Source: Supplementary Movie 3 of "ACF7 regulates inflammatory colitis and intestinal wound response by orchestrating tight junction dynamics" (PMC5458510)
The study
The authors ask what ACF7, a protein that crosslinks microtubules and F-actin, does at tight junctions and in wound repair in the gut. They use Caco-2 cells and mice with or without ACF7 in the intestinal epithelium, imaging the epithelium in live animals.

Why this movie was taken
It is the wild-type (normal ACF7) recording of a FRAP test (fluorescence recovery after photobleaching), made for comparison with a knockout movie. The mouse carries mRFP-ZO1 driven by the villin promoter, so the tight junction protein ZO-1 appears red in epithelial cells. A 561 nm laser excites the mRFP and is also used to bleach it. Single panel, one red channel, 28 frames; no clock, scale bar or bleach mark is visible in the frames supplied, and frame interval, bleached site and time of bleaching are not given. The caption says colonic epithelium, though the intravital methods describe exposing jejunum.

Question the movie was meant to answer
After bleaching, does mRFP-ZO1 signal at the junctions of normal epithelium change over time, and if so how quickly and how completely?

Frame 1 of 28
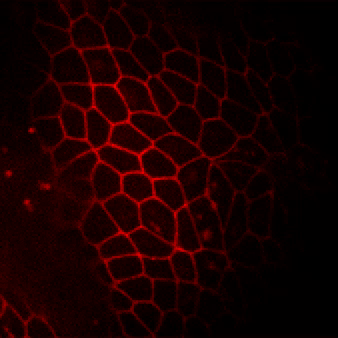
This is the living intestinal lining seen roughly face-on, where epithelial cells seal against one another near their apical ends. ZO-1 is a scaffold beneath that seal, linking tight junction membrane proteins such as claudins and occludin to the cortical actin ring. Here mRFP-ZO1 outlines nearly every cell in a continuous polygonal mesh, with only faint signal inside the cells, so most of the visible ZO-1 is held at junctions and the barrier's scaffold looks intact. The outlines fade toward the edges of the patch, probably because the curved tissue leaves the focal plane rather than because those cells lack ZO-1. A few cells contain bright puncta, perhaps vesicles or aggregates; those outside the mesh may be luminal material.

An intact junction is not necessarily a static one. In cultured epithelia, ZO-1 exchanges between the junction and a cytosolic pool within minutes, while a fraction stays tightly bound. Bleaching mRFP at a junction tests this: returning signal would report unbleached ZO-1 arriving, and a lasting deficit would suggest stably bound protein. ACF7, present here, could influence this exchange by coupling microtubules to junctional actin. I see no clear gap attributable to bleaching, so this frame probably shows the starting state, although bleach timing is not given.

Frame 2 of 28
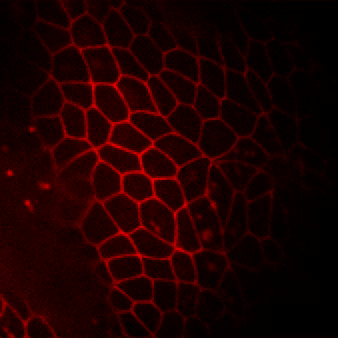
The epithelium holds its junctions steady over this interval: the same cells keep the same neighbours, and mRFP-ZO1 still runs unbroken along their shared borders, with no junction losing signal as a bleached one should. That does not mean ZO-1 molecules are standing still. If arrivals and departures balance, the scaffold looks constant while its molecules turn over, which is why a bleach is needed to reveal the exchange.

Cells at the margin beside the dark space show slightly clearer outlines, most likely because a small tissue movement brought their junctions nearer the focal plane; new ZO-1 recruitment would be hard to distinguish here, but nothing else suggests it. The puncta inside cells stay with their cells, while one outside the mesh shifts slightly relative to the junctions, which weakly favours loose luminal material. The pair of frames therefore serves as a stable reference, probably still before bleaching.

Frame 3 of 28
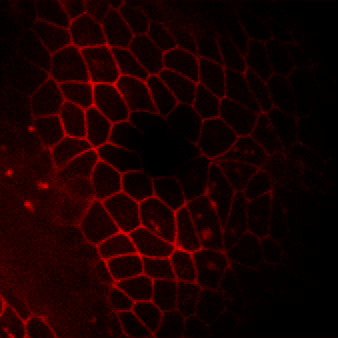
The laser has switched off mRFP in a patch centred on two adjacent cells and reaching into about eight around them, confirming frames 1 and 2 as the pre-bleach state. The epithelium itself appears undisturbed: surrounding cells keep their positions and contacts, with no stretching or closing in as expected if cells had been lost. ZO-1 is therefore probably still at those junctions, but no longer fluorescent.

The two central cells have lost almost all junctional and interior signal, including the border they share. The surrounding cells keep labelled borders on their far sides, yet their interiors have fallen to about 10–35% of their earlier level, with the darkening stepping at cell borders like petals. That pattern suggests cytosolic ZO-1 mixed through the bleached spot within each cell while junctional ZO-1 stayed put. It also fits ZO-1 being unable to cross between cells, so each must refill from its own supply. Partly bleached cells still have labelled junctional ZO-1; the central pair may depend on any unbleached pool deeper inside or on slower new synthesis. Recovery cannot be judged yet.

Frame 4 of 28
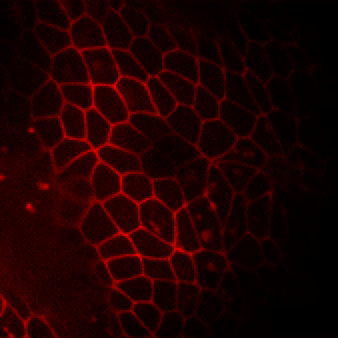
The bleached cells are already refilling with fluorescent mRFP-ZO1. Interiors of the partly bleached cells are back near their earlier level, and their borders have brightened toward the patch, while junctions around the two central cells reappear as thin, dim lines. They join the same neighbours at the same corners, so the contacts persisted through the bleach, as frame 3 suggested.

The central cells' interiors regain about half their earlier signal, but their junctions only about a quarter relative to unbleached borders. Cytosol ahead of junction fits unbleached ZO-1 diffusing through each cell, probably partly from below the bleached plane, then exchanging more slowly with bleached molecules at the junction; stray out-of-focus light may exaggerate the interior gain. Some sliding along the membrane is also possible. Each border contains ZO-1 from two cells, so partly bleached neighbours alone could restore part of the outlines.

Recovery is clearly incomplete. Some of this early rise could be mRFP molecules leaving a reversible dark state, and without the frame interval no rate can be given. Outside the mesh, one bright punctum jumps away from the margin while junctions stay put, favouring loose luminal material.

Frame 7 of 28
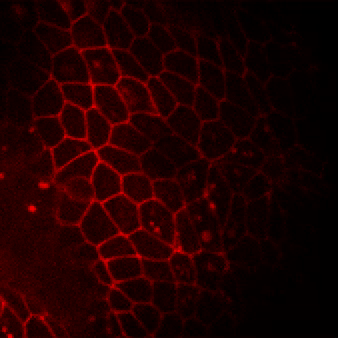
The bleached junctions are now refilling only slowly, after the quick early rise. A thin mRFP-ZO1 line has become visible across the dark centre, where the two central cells meet along the border the bleach erased. That border is informative: both cells were heavily bleached, so the returning label probably comes from their own remaining pools, although reversible dark-state recovery could contribute. Its dimness against unbleached borders fits a small labelled reserve, slow release of bound, bleached ZO-1, or both.

The tissue is also shifting through the focal plane. Marginal cells beside the dark space gain outlines, while junctions on the opposite flank fade and puncta inside several cells sharpen, as expected if the plane now cuts below some junctions. Loss of ZO-1 is unlikely, since cells keep their neighbours. This drift could hide or mimic part of the recovery, so the apparent slowing is provisional.

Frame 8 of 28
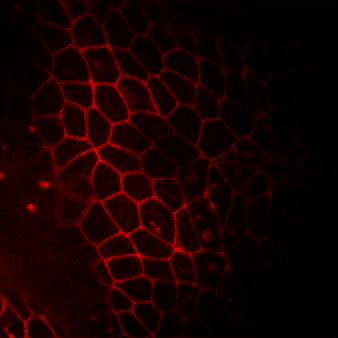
The epithelium has shifted back through the focal plane, undoing most of the frame 7 change. Marginal cells beside the dark space lose their mRFP-ZO1 outlines, while junctions on the opposite flank sharpen and the puncta inside those cells dim. Opposite changes in one step fit a curved sheet moving as a whole, probably with breathing or gut motility, better than ZO-1 leaving some junctions and joining others. They also suggest that the puncta lie below the tight junctions, as vesicles or aggregates would.

The bleached junctions, including the thin border between the two central cells, look slightly crisper, but unbleached junctions nearby sharpen too, so this is not clear evidence of new ZO-1 arriving. Those borders remain dimmer than their neighbours, leaving a deficit consistent with tightly bound, bleached ZO-1 or a depleted labelled pool. Cell contacts are unchanged. Recovery is best compared between frames with similar focus, relative to nearby unbleached junctions.

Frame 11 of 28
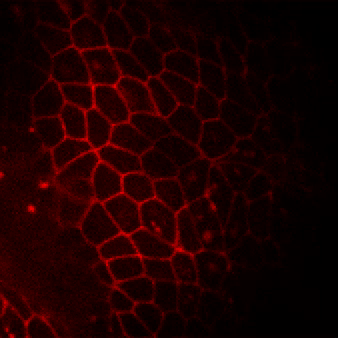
The bleached cells make little further progress: their ZO-1 scaffold stays in place, but no clear new gain of mRFP-ZO1 stands out. Their interiors look slightly brighter than in frame 8, but so do those of unbleached cells and the neighbouring dark space, so this small rise is not specific recovery. With focus now similar to frame 8, the persistent deficit supports the slowing suggested at frame 7, although the frame interval is still unknown.

The border shared by the two central cells remains among the faintest, while several of their outer borders, shared with less-bleached neighbours, are stronger. That fits each junction being filled from both sides, though uneven bleaching could leave the same pattern. Slow release of bound, bleached ZO-1 probably limits refilling, but these cells may also have too little labelled protein left to regain full brightness even if exchange continues. Cells keep their neighbours throughout.

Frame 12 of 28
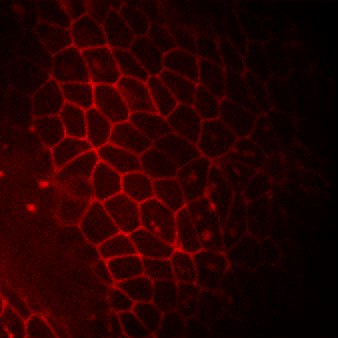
The bleached cells gain no clear mRFP-ZO1 over this single-frame step. The border between the two central cells is still faint, and their outer borders keep the same deficit relative to unbleached junctions nearby, where focus has barely changed. One frame is too short to call a plateau, but it agrees with the slow phase already seen and gives no sign of a late burst of delivery.

The visible change lies away from the bleach. A marginal cell beside the dark space regains part of its outer outline while the border with its neighbour blurs into a haze, and faint outlines also emerge on the far opposite flank. Fresh junction assembly at both edges at once is unlikely. The domed sheet has probably shifted in depth, so that the plane meets junctions lower on both slopes, unlike the opposing changes in frame 8. The cells keep their neighbours.

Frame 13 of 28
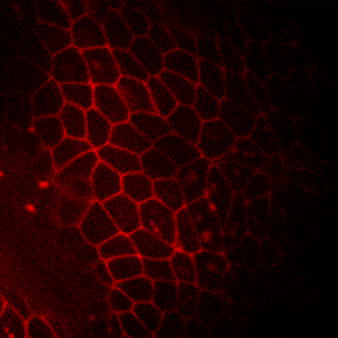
The bleached cells show no clear further gain of mRFP-ZO1. The border between the two central cells remains a thin, faint line, and their other borders still lag behind unbleached junctions nearby, which hold almost the same sharpness and position. The slow phase therefore continues: most of the visible return came early, and any exchange still under way adds too little label to detect from one frame to the next.

Cell interiors dim slightly across the sheet, and so does the neighbouring dark space. A shared drop in background explains this better than cells exporting or degrading cytosolic ZO-1, and it supports treating the small interior rise at frame 11 as nonspecific. The lower marginal cell loses much of the outer outline it showed in frame 12, and several puncta on the opposite flank soften. That partial reversal fits another small tissue movement, not junction disassembly. Neighbour contacts remain unchanged, so the epithelium appears to keep its seal in place during the slow refilling.

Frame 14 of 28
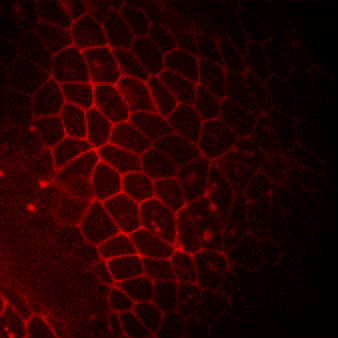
The bleached cells remain in the slow phase, with no clear gain of mRFP-ZO1 over this interval. The border between the two central cells is still a faint line, and their other borders lag behind nearby unbleached junctions as before. Nor does a bright front advance from the labelled ends of partly bleached borders toward the dark centre, so sliding of ZO-1 along the membrane, if it occurs, adds too little to see in one step. Bound, bleached ZO-1 that leaves slowly, or a depleted labelled pool, still explains the deficit best.

Cell interiors brighten slightly in bleached and unbleached cells alike, roughly reversing the dip at frame 13, so this is shared fluctuation rather than a cytosolic refill. Slightly clearer outlines on one flank and puncta inside a few cells fit another small focal shift. Every traceable cell keeps its neighbours.

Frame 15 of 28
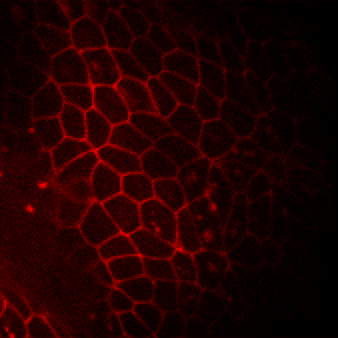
The bleached cells show no distinct gain over this single step: the border between the two central cells is still faint, their other borders lag as before, and interiors dim slightly in bleached and unbleached cells alike. Small steps have added up, however. Relative to unbleached borders, the central junctions have climbed from about a third of their pre-bleach mRFP-ZO1 at frame 8 to nearly a half now, so slow exchange has probably continued, although focus shifts blur its size. Continued dimness fits bleached ZO-1 still holding junctional sites, a depleted labelled pool, or both.

Cells beside the dark space move slightly outward while those on the opposite flank barely move, and neighbour contacts hold. A small flexing or depth change of the domed sheet, probably from breathing or gut motility, explains this better than cells migrating or remodelling junctions. The puncta outside the mesh move with the margin in this step, but since the start they have drifted in different directions relative to it, which still favours loose luminal material.

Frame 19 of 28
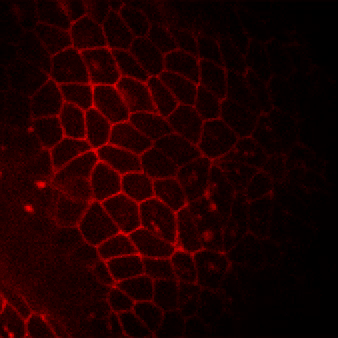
The bleached cells remain in the slow phase across four more frames, which makes a plateau more likely than any single step could. The border between the two central cells is still a faint line, and their outer borders still carry less mRFP-ZO1 than nearby unbleached junctions; measured against those, the central borders hold at close to half their pre-bleach level. About half of what was lost therefore returned quickly or over the first dozen frames, leaving bleached ZO-1 that is tightly held, too little labelled ZO-1 to replace it, or both.

Junctions on the flank away from the dark space fade at frame 18 and are back by frame 19, and cells keep their neighbours, so a brief focal shift is likelier than ZO-1 loss. The bright puncta outside the mesh drift slightly farther from the margin than the nearby junctions move, which does not suggest firm attachment to the tissue.

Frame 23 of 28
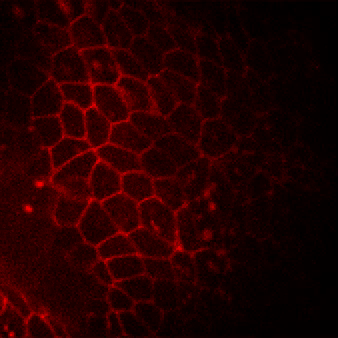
The epithelium is tilting or sinking through the focal plane, and this now masks the slow phase of ZO-1 exchange. Junctions on the flank away from the dark space fade, partly return and fade again, while marginal cells beside that space gain outer outlines. Such opposite, back-and-forth changes fit a domed sheet moving with breathing or gut motility; steady imaging bleaching would neither reverse nor brighten the margin, though it could add a slow loss beneath, since the picture is grainier than at the start. Puncta on the fading flank remain visible, as expected if they lie below the tight junctions.

The border between the two central bleached cells has almost vanished, but nearby unbleached junctions weaken too, so ZO-1 has probably not left it. Cells keep their traceable neighbours, and no late rise in mRFP-ZO1 stands out at the bleached junctions. The plateau remains likely, with incomplete replacement of bleached ZO-1, but this frame is a poor one for judging how complete recovery is.

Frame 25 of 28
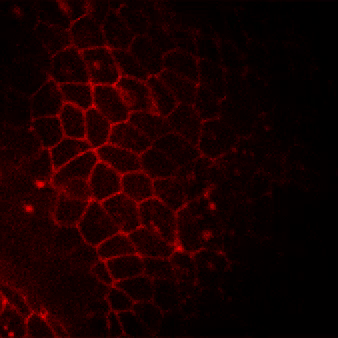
The bleached cells show no late gain of mRFP-ZO1. The border between the two central cells stays at the limit of detection, and their outer borders remain dimmer than the unbleached junctions toward the dark space. The plateau is therefore still the best reading, with bleached ZO-1 probably holding many junctional sites, too little labelled protein left to replace it, or both.

Little changes at first. Then, in a single step, cell interiors, the dark space and the outlines on both flanks dim together, while junctions in the middle of the sheet keep their positions and most of their signal. Cytosolic ZO-1 loss would not darken the dark space as well, and gradual imaging bleaching would not act so abruptly. A drop in collected out-of-focus light is likelier, perhaps from a small tissue movement, and unlike the frame 23 tilt it affects both flanks alike. Traceable cells keep their neighbours, so nothing suggests junction disassembly.

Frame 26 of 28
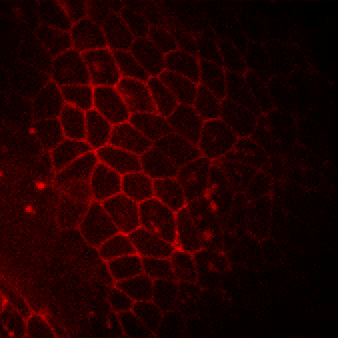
The epithelium has rocked back through the focal plane, showing that the junctions lost from view at frames 23 and 25 were still there. On the flank away from the dark space, mRFP-ZO1 outlines return across many cells in a single step, with the same neighbours, while marginal cells beside the dark space lose theirs. Disassembly and rebuilding in such opposite directions at once is implausible, so a domed sheet moved by breathing or gut motility remains the best explanation. The return shows the earlier fading was mainly focal, although some imaging bleaching beneath it cannot be ruled out.

This makes the frame a fairer test of recovery. The border between the two central bleached cells is just discernible again, supporting the frame 23 inference that ZO-1 had not left it, but it and several outer borders stay dimmer than refocused unbleached junctions nearby. Better focus therefore does not erase the deficit, which favours incomplete replacement of bleached ZO-1. Tight binding and a depleted labelled pool still cannot be separated.

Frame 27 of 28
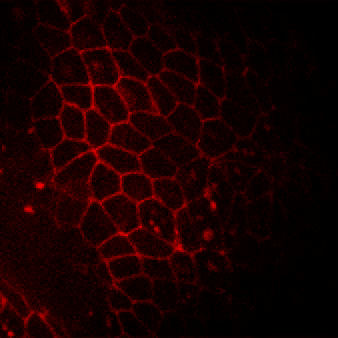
The epithelium rocks part of the way back again, by less than it moved at frame 26. Upper marginal cells beside the dark space regain crisper mRFP-ZO1 outlines while lower ones stay faint, junctions on the opposite flank dim slightly but remain visible, and puncta inside a few cells there sharpen. Every traceable cell keeps its neighbours. This again fits a domed sheet moving through the focal plane, with the puncta lying below the tight junctions. Haze over the dark space and cell interiors falls together, so the darker interiors do not report cytosolic ZO-1 being consumed or recruited to junctions.

The two central bleached cells keep a thin shared border, perhaps slightly stronger against the lower haze; some of their other borders strengthen and others weaken, so new ZO-1 arriving cannot be told from the tilt. Most remain dimmer than well-focused unbleached junctions toward the dark space. The deficit has now persisted through opposite tilts, so focus alone is unlikely to explain it; incomplete replacement of bleached ZO-1 remains the best reading.

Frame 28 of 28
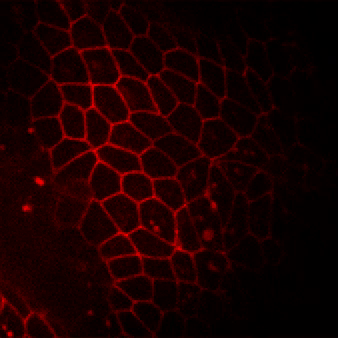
The epithelium ends with its junctional network intact: mRFP-ZO1 outlines reappear across the flank away from the dark space and among cells on the upper margin, joining the same neighbours, while a few marginal cells lower beside the dark space stay faint. Junctions throughout the sheet sharpen at once, so refocusing, helped by a less grainy image, explains much of this. The bleached borders nevertheless gain about 25%, roughly twice the gain of unbleached junctions, so some slow return of ZO-1 that earlier blur and tilt obscured has probably become visible too.

The two central bleached cells now show a clear, continuous shared border, at about half its pre-bleach strength relative to unbleached junctions; their borders together reach about 60%. ZO-1 in normal epithelium therefore returns visibly soon after bleaching, then slowly, and remains incomplete. Tightly held bleached ZO-1, a depleted labelled pool, or both could explain that, and without timing no rate can be given; ACF7's contribution cannot be judged from this movie alone.

The two bright puncta beside the margin shift while nearby junctions hold still, continuing the independent drift expected of loose luminal material.

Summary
ZO-1 is a cytoplasmic scaffold that links tight junction membrane proteins to cortical actin. In this normal mouse epithelium, mRFP-ZO1 sits mostly along cell borders, forming a continuous polygonal network in frames 1–2. By frame 3 the laser has silenced two adjacent cells almost completely and about eight around them partly, without disturbing neighbour contacts. The partly bleached cells go dark inside while their far borders stay labelled, which fits a cytosolic pool mixing within each cell while junctional ZO-1 stays put. By frame 4 interiors have largely returned, to about half in the central pair, whereas the central junctions reach only about a quarter. Unbleached ZO-1 probably diffused within each cell and then exchanged at the membrane, although reversible mRFP dark states and stray light may contribute.

Return then slows. Relative to unbleached borders, the central junctions stand at about a third of their pre-bleach level by frame 8, close to half at frames 15–25, and about 60% at frame 28. Frames 12–26 look nearly flat, but the focus drift and grain that obscure frames 20–27 could hide slow exchange, so a true plateau is not established. Throughout, the domed tissue rocks, probably with breathing or gut motility, while traceable cells keep their neighbours. No clock is available, so times are frame numbers only.

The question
The movie answers this partly. Junctional mRFP-ZO1 does return in normal epithelium: frame 3 shows the loss, frame 4 an early return, and frames 8, 15 and 28 progressively stronger bleached borders. Recovery is substantial but incomplete, about 60% at frame 28, which among the post-bleach frames resembles frame 1 best in focus. The shared central border reaches only about half. These are estimates from a compressed movie whose brightness may have been adjusted between frames, so imaging bleaching cannot be measured directly. Other work fits an intermediate result: about 62% of ZO-1 was mobile in cultured MDCK cells (PMC12346661) and about 11% in embryonic mouse epidermis after five minutes, while an earlier mouse small intestine study reportedly found recovery like that in culture (PMC3747223).

Speed cannot be given as a rate or half-time without the frame interval. In the companion knockout movie, bleached junctions keep about 40% of their relative signal and show no net return over its remaining frames. That contrast is in line with ACF7 aiding ZO-1 exchange, but the knockout bleach is larger and shallower, its tissue is hazier and its interval is also unknown, so one pair of movies cannot establish it.

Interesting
First, the border between the two most bleached cells lags behind their outer borders. Each cell may refill its junctions from its own limited ZO-1 pool, with less-bleached neighbours supplying the other side. Confidence is low to moderate, since uneven bleaching could look the same. Bleaching one border, one whole cell or two adjacent cells, with z-stacks, would test it.

Second, a few cells on the flank away from the dark space hold bright puncta from start to finish, sharpest when their junctions defocus. They are probably below the tight junctions and could be endocytosed ZO-1, reporter aggregates or autofluorescent lysosomes. Position is moderately certain, identity unknown. The puncta outside the mesh differ: they drift independently of the junctions, so they are probably luminal material. Spectral imaging of reporter-negative mice, endosomal markers and FRAP of the puncta would help.

Third, two cells beyond the strongly bleached group keep brighter interiors than most of their neighbours from first frame to last. They may express more reporter or hold more non-junctional ZO-1, although cell depth could mimic this. Confidence is low. Three-dimensional imaging with ZO-1 antibody staining would distinguish these.

